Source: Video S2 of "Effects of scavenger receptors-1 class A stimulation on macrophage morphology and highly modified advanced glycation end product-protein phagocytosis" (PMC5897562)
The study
The authors expose cultured RAW264.7 mouse macrophage-like cells to albumin (BSA) modified into AGEs, either AGE-2 (made with glyceraldehyde) or AGE-3 (made with glycolaldehyde), and study how the cells interact with these proteins and which cell-surface receptors are involved.

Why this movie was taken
It is the live-imaging record for AGE-3; a companion movie covers AGE-2. Cells are kept at 37 °C and 5% CO2 with 200 µg/ml AGE-3 labelled with Alexa Fluor 488 (green). Red is most likely PKH26, the cell-membrane dye used in the paper's related confocal experiments; the available text does not confirm this for the movie. Time-lapse Z-stack fluorescence is overlaid on phase contrast (grey). Single panel, labelled AGE3. The clock at bottom right gives hours and minutes since the movie began, from 0h00m to 3h30m, about 5 min per frame judging by the frame count. The scale bar is given as 50 µm for stills taken from this movie.

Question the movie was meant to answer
Over several hours with labelled AGE-3, where is the green signal relative to the cells, and what do the cells' shapes and behaviour look like over time?

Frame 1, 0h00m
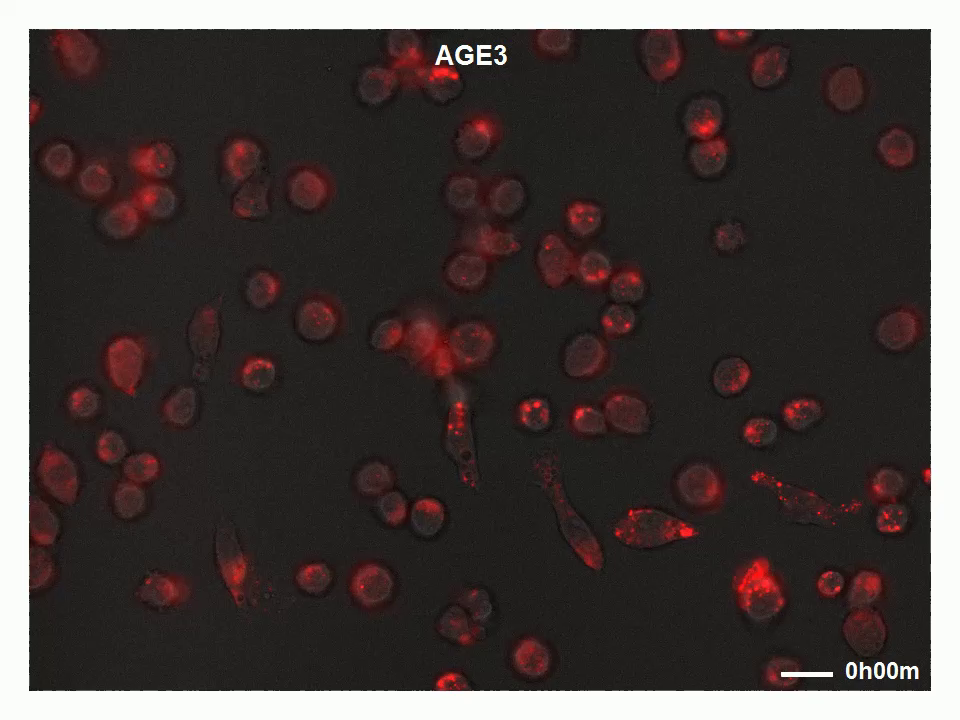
RAW264.7 cells are mouse macrophage-like cells that adhere, crawl by extending actin-driven protrusions, and sample their surroundings by endocytosis. In other work, macrophage scavenger receptors bind modified proteins such as AGE-albumin and carry them into endosomes and lysosomes for degradation, while AGE receptors such as RAGE mainly signal. This experiment asks where Alexa 488-labelled AGE-3 goes once it meets these cells, whether it stays on the surface or moves inside, and whether the cells change shape or behaviour as it accumulates.

At the start, the cells carry no detectable AGE-3, so any later cell-associated signal can be read as gain during the recording. The dissolved protein is not visible between cells either, probably because it is dilute relative to the display threshold. Most cells are compact and round, singly or in small clusters, suggesting weak spreading, while a few are spindle-shaped and polarised, with drawn-out ends. The membrane dye, probably PKH26, gives a diffuse signal over the cells plus bright spots, likely dye already carried into endosomes, though surface aggregates could look the same. One elongated cell holds dark, round, dye-free spaces that are probably vacuoles, so some vacuolation precedes any visible AGE-3 uptake.

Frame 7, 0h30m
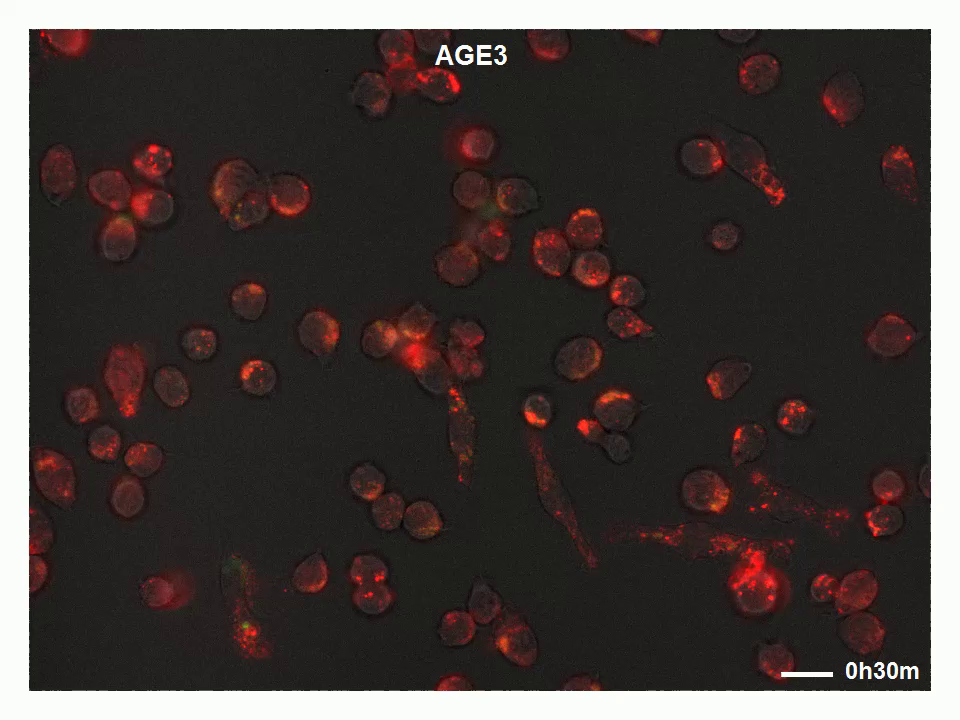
The macrophages have begun capturing AGE-3. Its label first appears within about 5 minutes in a lower-left spindle cell, as a patch beside the brightest dye rather than over it, joined by a compact AGE-3-rich spot by 15 minutes. Faint AGE-3 also shows between cells in two upper clusters at 5 minutes. From about 15 minutes it builds in many cells as patches and granules crowded to one side and partly overlapping the membrane dye. Receptor binding followed by endocytosis would explain this, with early endosomes carrying ligand and dyed membrane together towards one pole. Fluid-phase uptake could contribute, and the overlay cannot separate surface clusters from vesicles just beneath. Loading is uneven, so cells probably differ in receptor number or endocytic activity.

The cells remain motile: one of the touching upper-right pair spreads and elongates away from its partner, and a lower-right spindle cell stretches towards a brightly dyed neighbour. In the central cluster, a large round cell is replaced by two smaller ones at 15–20 minutes, and a lower-left round cell is pinched into two lobes by 30 minutes. Both look like cytokinesis, so some of the round cells at the start were probably mitotic rather than merely weakly spread.

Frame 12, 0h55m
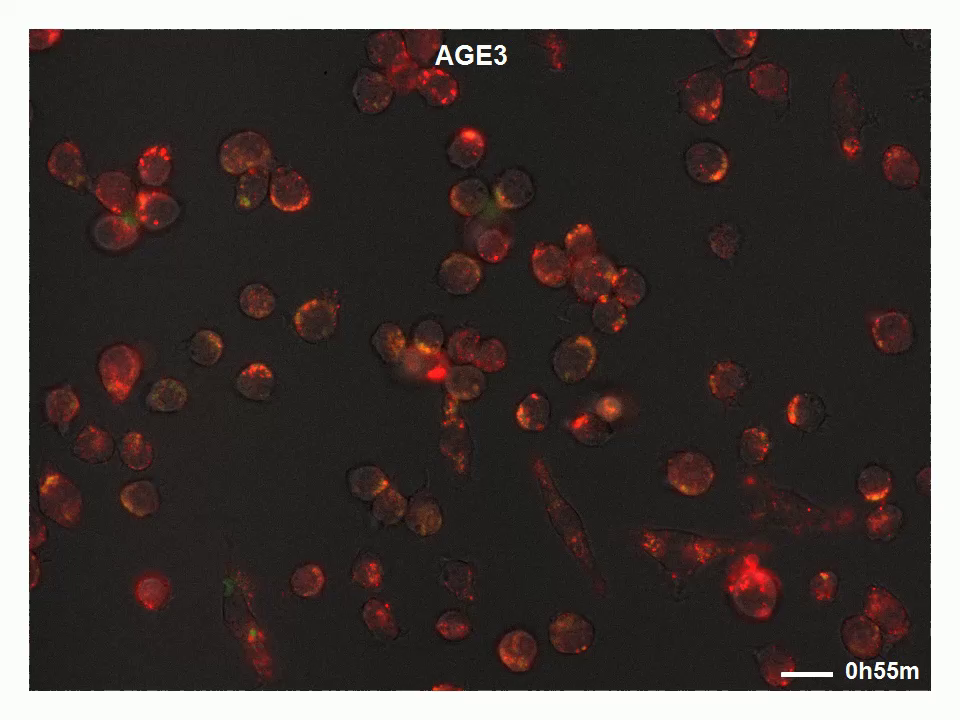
The macrophages keep accumulating AGE-3. More round cells now carry label overlapping the dye, as rim granules or one-sided crescents. This fits continued binding and delivery into peripheral endosomes, although surface clusters remain possible. Small AGE-3 patches with little dye persist where cells meet in two upper clusters. They may be protein trapped between cells, so not all label need be internal.

The lobed lower-left cell has separated into two, strengthening the cytokinesis reading. Elsewhere, shape changes run both ways: an upper-right round cell draws out into a spindle with a bright end, while the AGE-3-bearing lower-left spindle shortens by 35 minutes and re-extends by 50–55. Such cycles suggest shifting actomyosin contraction and adhesion, with no evident population-wide spreading. Near the centre, a loaded cell stretches towards a neighbour, retracts, then reaches a dye-capped cell by 50 minutes; its blurred outline at 55 suggests it is rising or climbing over it, rather than a sudden gain in AGE-3.

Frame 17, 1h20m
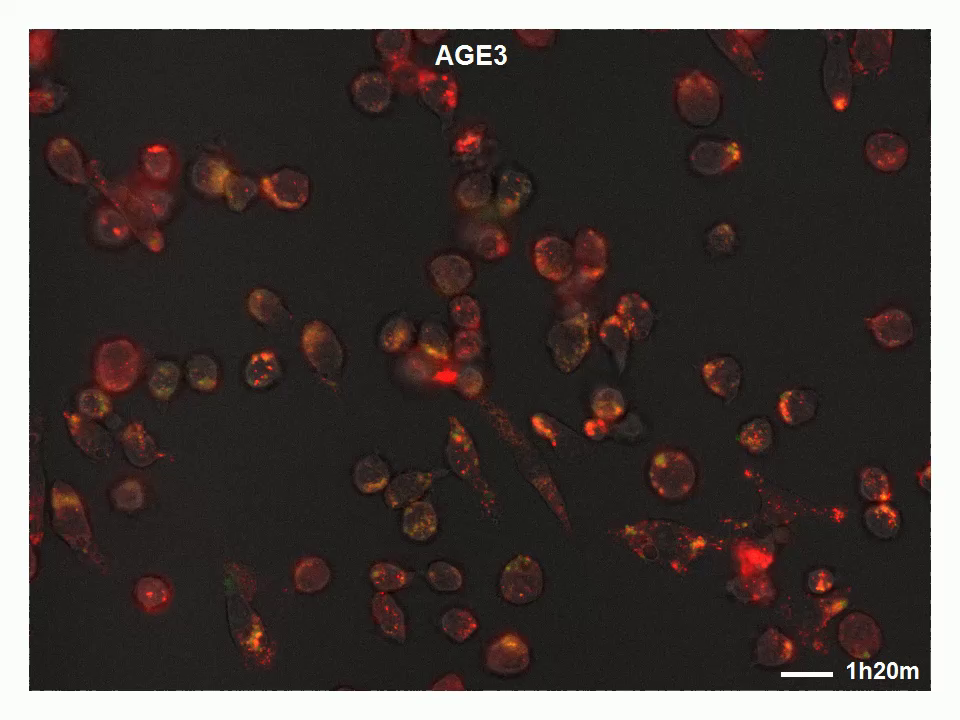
The macrophages are probably sorting captured AGE-3 into larger endosomes. Label is now more distinctly granular, mostly overlapping the dye, and several cells gather it into one or two patches. Vesicle fusion and transport would explain this, though surface capping is not excluded. The patch between cells in the upper-central cluster stays in place but dims after 1h00, while an adjoining cell gains AGE-3 granules at the edge facing it. Some uptake from the patch is possible, but AGE-3 across the whole field also looked crispest at 1h00, so focus probably explains much of the dimming. In the upper-left cluster, the other patch is lost from view as a cell spreads across it.

Shape changes remain reversible: a round cell right of centre flattens within 5 minutes, tapers, then rounds up by 1h20 with its label gathered in a spot. Several cells have tapered tails, and the loaded spindle below the central cluster moves clear of it. The blurred central cell was sharp and round by 1h00, supporting a brief lift out of focus. The lower-right spread cell holds clear vacuoles beside AGE-3 granules; since vacuoles preceded uptake, AGE-3 need not be the cause.

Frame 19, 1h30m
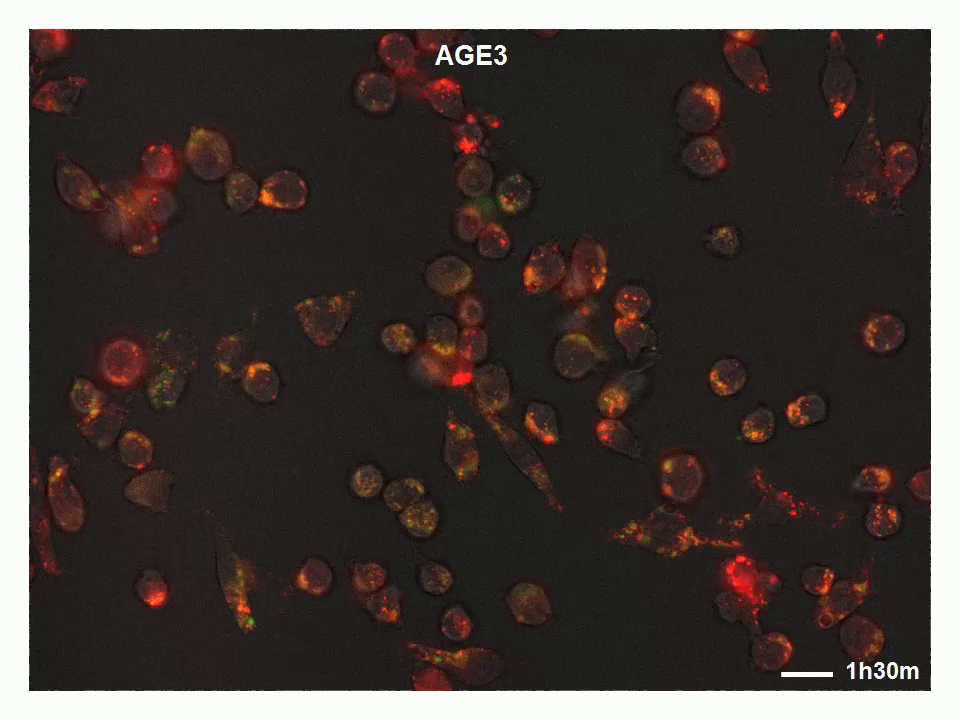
More AGE-3 now sits in compartments carrying little membrane dye, probably because endosomes are separating ligand from dyed membrane. In other cells, ligand released from receptors moves on towards lysosomes while membrane recycles. In the lower-left spindle, a compact AGE-3 spot present since about 15 minutes has moved to the lower end, and its dye-to-AGE-3 signal ratio has fallen, unevenly, from about 0.8 to 0.4. Distinct AGE-3 granules also show in the lower-right spread cell. Most label still overlaps the dye, and vesicle movement between channel exposures could mimic separation.

Several loaded macrophages also flatten and move. One of the paired round cells on the left spreads, scattering its granules, which suggests many separate vesicles. Left of centre, a spindle pushes out a ragged edge by 1h25, then becomes triangular; a round cell at the bottom elongates. Other cells stay round, so AGE-3 loading alone does not predict shape.

The AGE-3 patch between cells in the upper-central cluster is distinct by 1h30, in the same place and larger than at 0h45, so nothing its neighbours take up has yet emptied it.

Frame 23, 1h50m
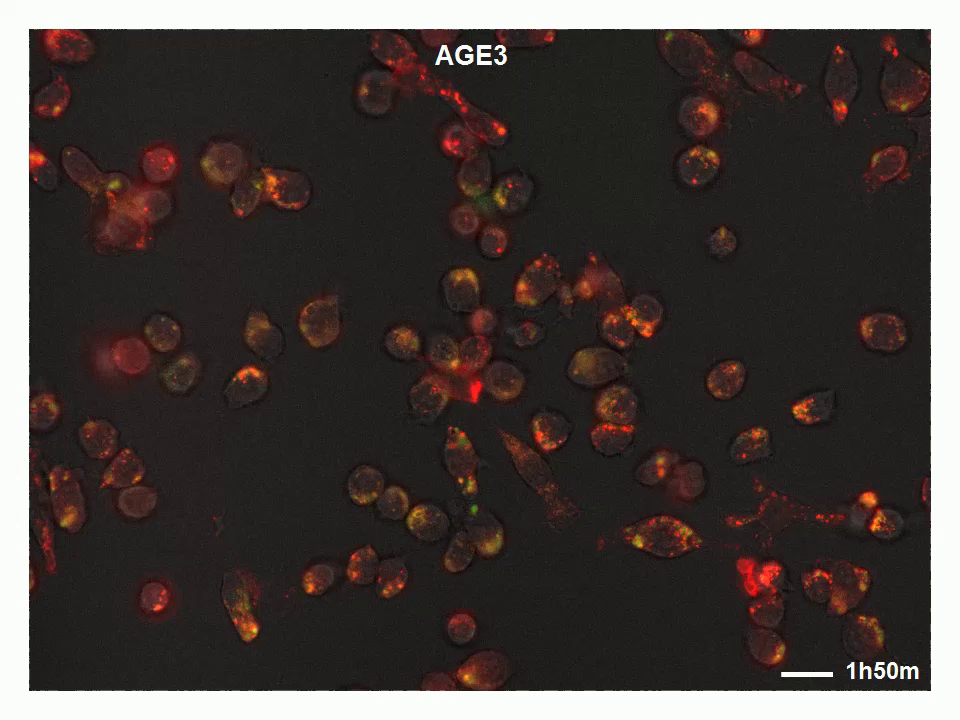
A loaded macrophage completes division. The large round cell above the lower-right spread cell stays round to 1h40, then is two touching cells by 1h45. By 1h50 one daughter shows brighter AGE-3 and dye granules, so vesicles may have been shared unequally, although focus could exaggerate this. AGE-3 loading therefore does not prevent cytokinesis in this cell. On the left, another large, round, heavily dyed cell becomes a smaller sharp cell overlapping a blurred partner at 1h50, possibly a division with one daughter out of focus.

Other cells pull back. The lower-right spread cell draws in its long process by 1h50, becoming lens-shaped with AGE-3 granules near both ends. The triangular cell left of centre rounds off, as retraction by actomyosin and adhesion release would do. The flattened cell of the left-hand pair rounds up again beside its partner by 1h40.

A dye-poor AGE-3 patch touches a lower-central cell's edge at 1h35, caps it at 1h40, then disappears; another sits between that cell and the loaded spindle at 1h50. Capture of surface aggregates or shed material would fit, but internalisation is unproven. The upper-central patch between cells also persists.

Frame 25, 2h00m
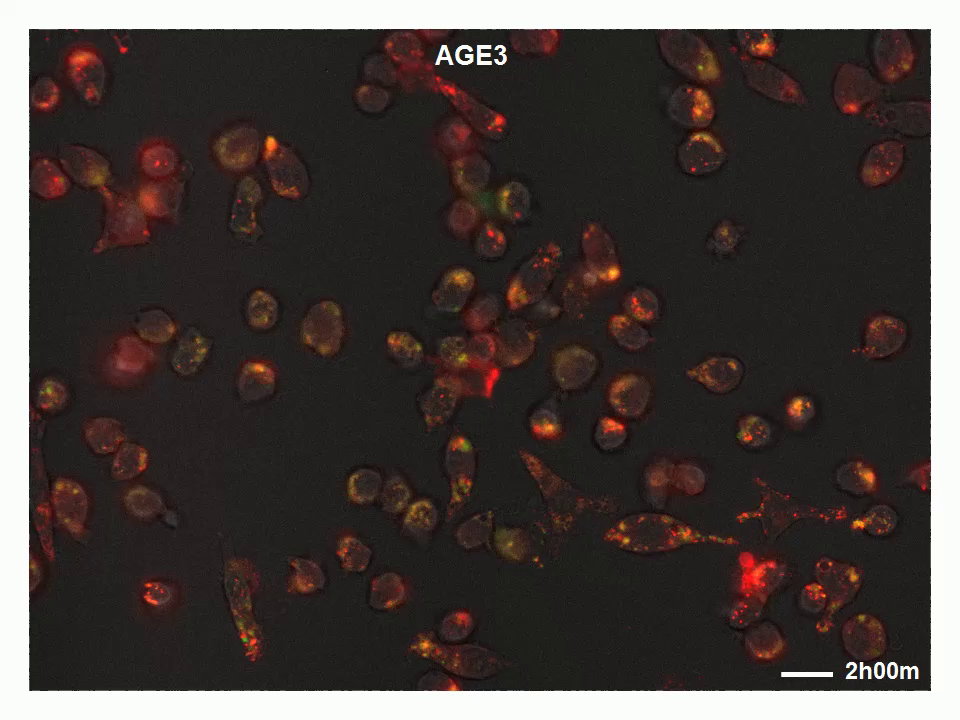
The macrophages carry captured AGE-3 into newly extending processes. The lower-right lens-shaped cell re-extends toward its branched neighbour, and by 2h00 a file of AGE-3 and dye granules lines the thin process; vesicle transport along microtubules would explain this, though surface-bound clusters could ride out too. The lower-left spindle still holds its compact, dye-poor AGE-3 spot near the lower end. Its persistence while the cell lengthens and shortens around it favours a stable compartment or a firmly attached aggregate over passing debris.

Motility remains varied. The central spindle broadens one end into a forked front by 1h55 and keeps it, probably through branching actin protrusion and new adhesions. A round cell right of centre tapers by 2h00, while two loaded neighbours round up. Left of centre, a cell extends a fine process at 1h55 and retracts it by 2h00.

The recent daughters look ragged at 1h55, probably ruffling, then smoother. Both now appear diffuse, without the granule difference, weakening my suggestion of unequal inheritance. The lower-central AGE-3 patch shrinks to a spot at the cell edge, then is lost; uptake remains unproven.

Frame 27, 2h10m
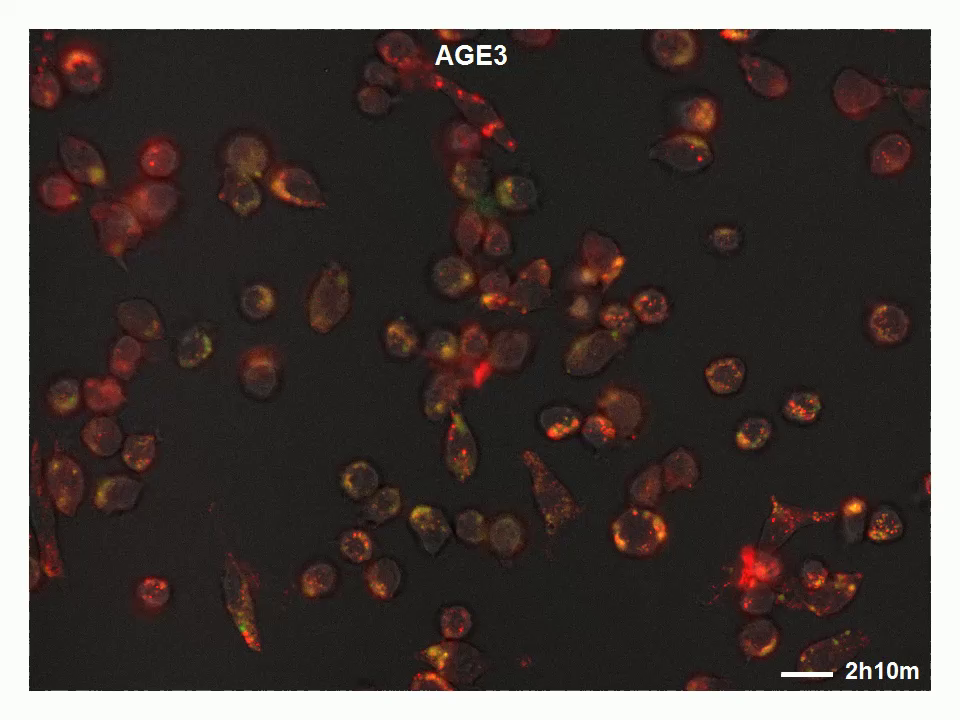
The macrophages keep their AGE-3 cargo while reversing shape. The lower-right cell withdraws its granule-lined process within 5 minutes, packing AGE-3 and dye towards both ends, and is round by 2h10 with large clusters around a dim centre. Actomyosin contraction and adhesion release would explain this, with vesicles carried back and crowded around the nucleus; coalescence into larger endosomes is possible but unresolved. It may be rounding for mitosis, or simply retracting, as it has before.

The forked central cell loses its side branch, and the tapered cell right of centre rounds up, its granules now in a peripheral ring. Meanwhile a diffuse round cell near the centre elongates towards its neighbours by 2h10, and a lower-right round cell flattens, scattering its granules.

On the left, the dyed body that has shown a sharp and a blurred part since 1h50 resolves by 2h05 into two touching cells, each smaller than the earlier round cell. That fits division with the daughters lying at different heights, begun by 1h50, though no furrow was seen and a stacked pair could have parted. The upper-central AGE-3 patch persists between cells, still apparently uncaptured.

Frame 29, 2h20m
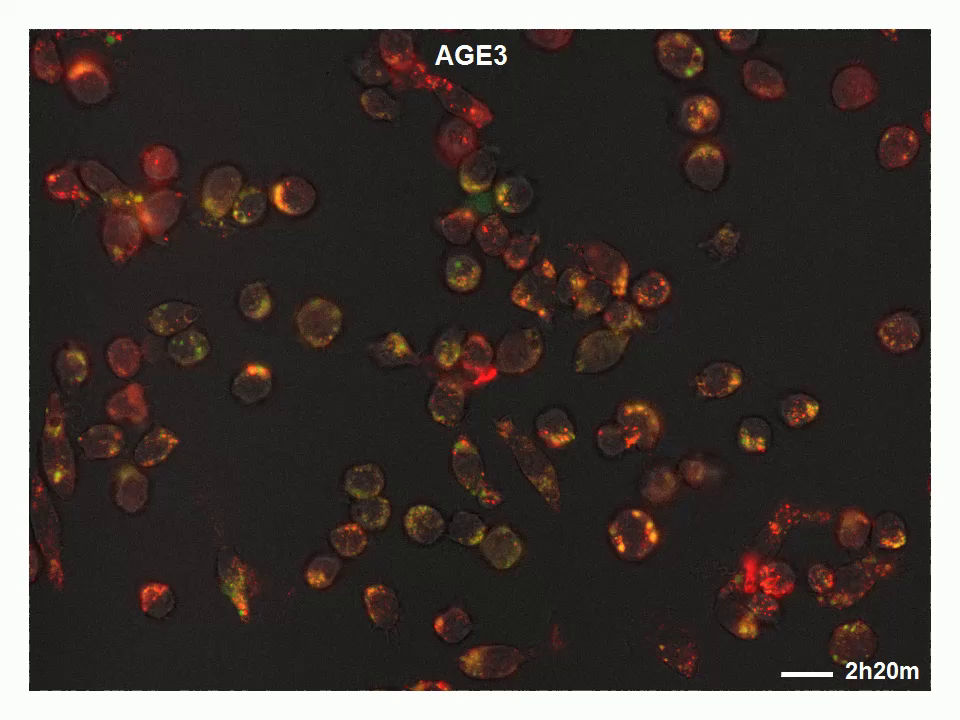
The macrophages keep captured AGE-3 through another round of shape change, its position tracking how each cell is built. The large lower-right cell has stayed round throughout these ten minutes, its AGE-3 and dye sharpening into a few bright clusters around a dim centre. Rounding that lasts makes mitosis somewhat more likely than brief retraction, but no furrow is visible; endosome clustering or fusion would explain the brighter spots.

Contraction and protrusion run side by side. An elongated cell left of centre, a lens-shaped upper-right cell and a left-hand spindle round up by 2h15, the spindle gathering its label in a crescent. The flattened lower-right cell rounds by 2h20. Meanwhile, a left-edge cell draws out into a spindle, and the central forked cell narrows. The loaded spindle beside it grows a granule-filled tail by 2h20, with AGE-3 also concentrated at its opposite end, consistent with vesicle transport into processes.

The upper-central AGE-3 patch between cells persists, still with no evident uptake.

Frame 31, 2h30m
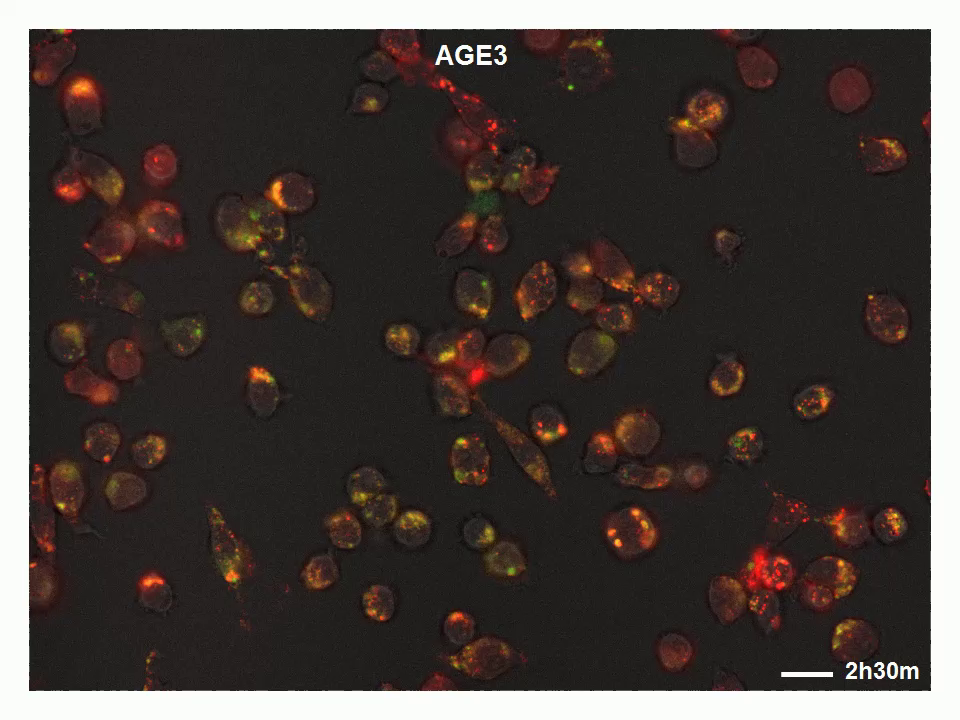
The macrophages switch quickly between spread and rounded states, and their AGE-3 cargo is redistributed with them. Left of centre, a large round cell with diffuse label elongates by 2h25, and by 2h30 sends a process bearing AGE-3 and dye towards a neighbouring cluster, as polarised actin protrusion with vesicle transport would do. A loaded upper-right cell seems to crawl away while flattening, and by 2h30 has bright, dye-poor AGE-3 spots at its edges. These could be separated endosomes or surface aggregates. A similar spot appears on a lower-central cell.

Other cells contract. The central loaded spindle has withdrawn its tail by 2h30, leaving granules around its periphery, and a spread granular cell near the bottom rounds up within 5 minutes.

The large lower-right cell is still round, with clusters flanking a dim centre. Mitosis remains possible, but 20 minutes without a furrow cannot distinguish it from prolonged rounding. The upper-central AGE-3 patch also persists, although the surrounding cells rearrange.

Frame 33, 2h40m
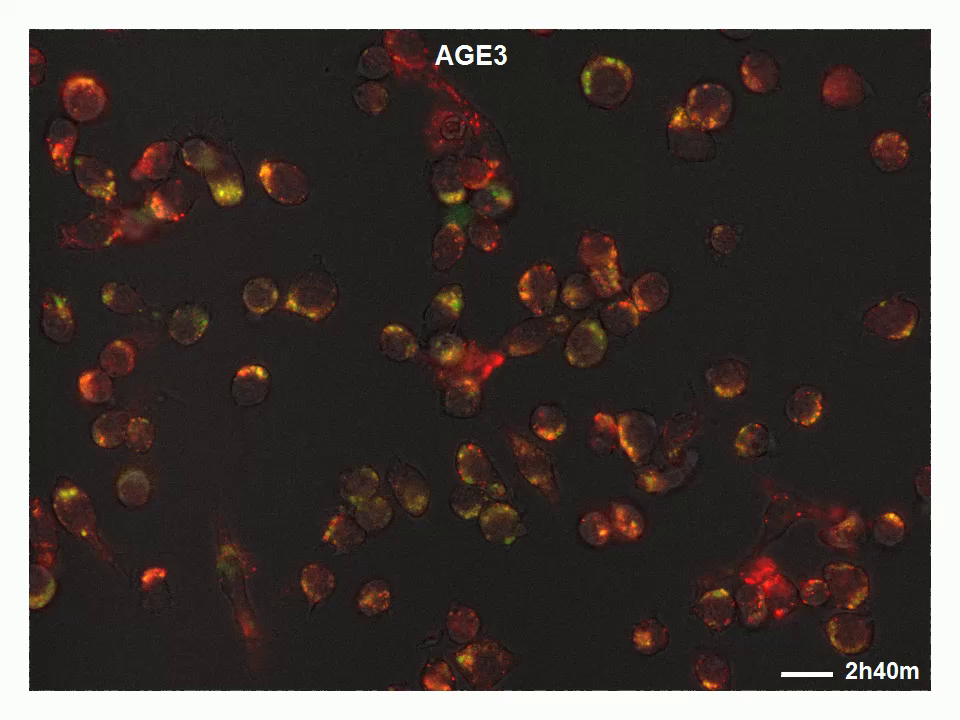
A loaded macrophage divides: the large lower-right cell, round since 2h10, keeps its clusters flanking a dim centre until 2h30. At 2h35 it broadens slightly and the clusters lie across its middle, then it gives way to two touching cells by 2h40. This resolves my uncertainty in favour of mitotic rounding over retraction. Both daughters carry dye-overlapping clusters, so AGE-3-bearing endosomes were probably shared between them, although surface-bound material could be inherited too.

The flattened upper-right cell contracts within 5 minutes and is round by 2h40, its dye-poor AGE-3 spots gathered into a crescent along one side. The label stays with the cell as it moves, favouring firm binding or internalisation over loose debris. Left of centre, the cell reaching toward a cluster withdraws its process by 2h35 and rounds up, with granules gathered beside its neighbour. Meanwhile, a left-edge cell draws out a tail and the lower-left spindle lengthens, with granules along it. The upper-central AGE-3 patch persists between cells but has shifted by about two-thirds of a cell diameter since 2h30, together with the cells around it.

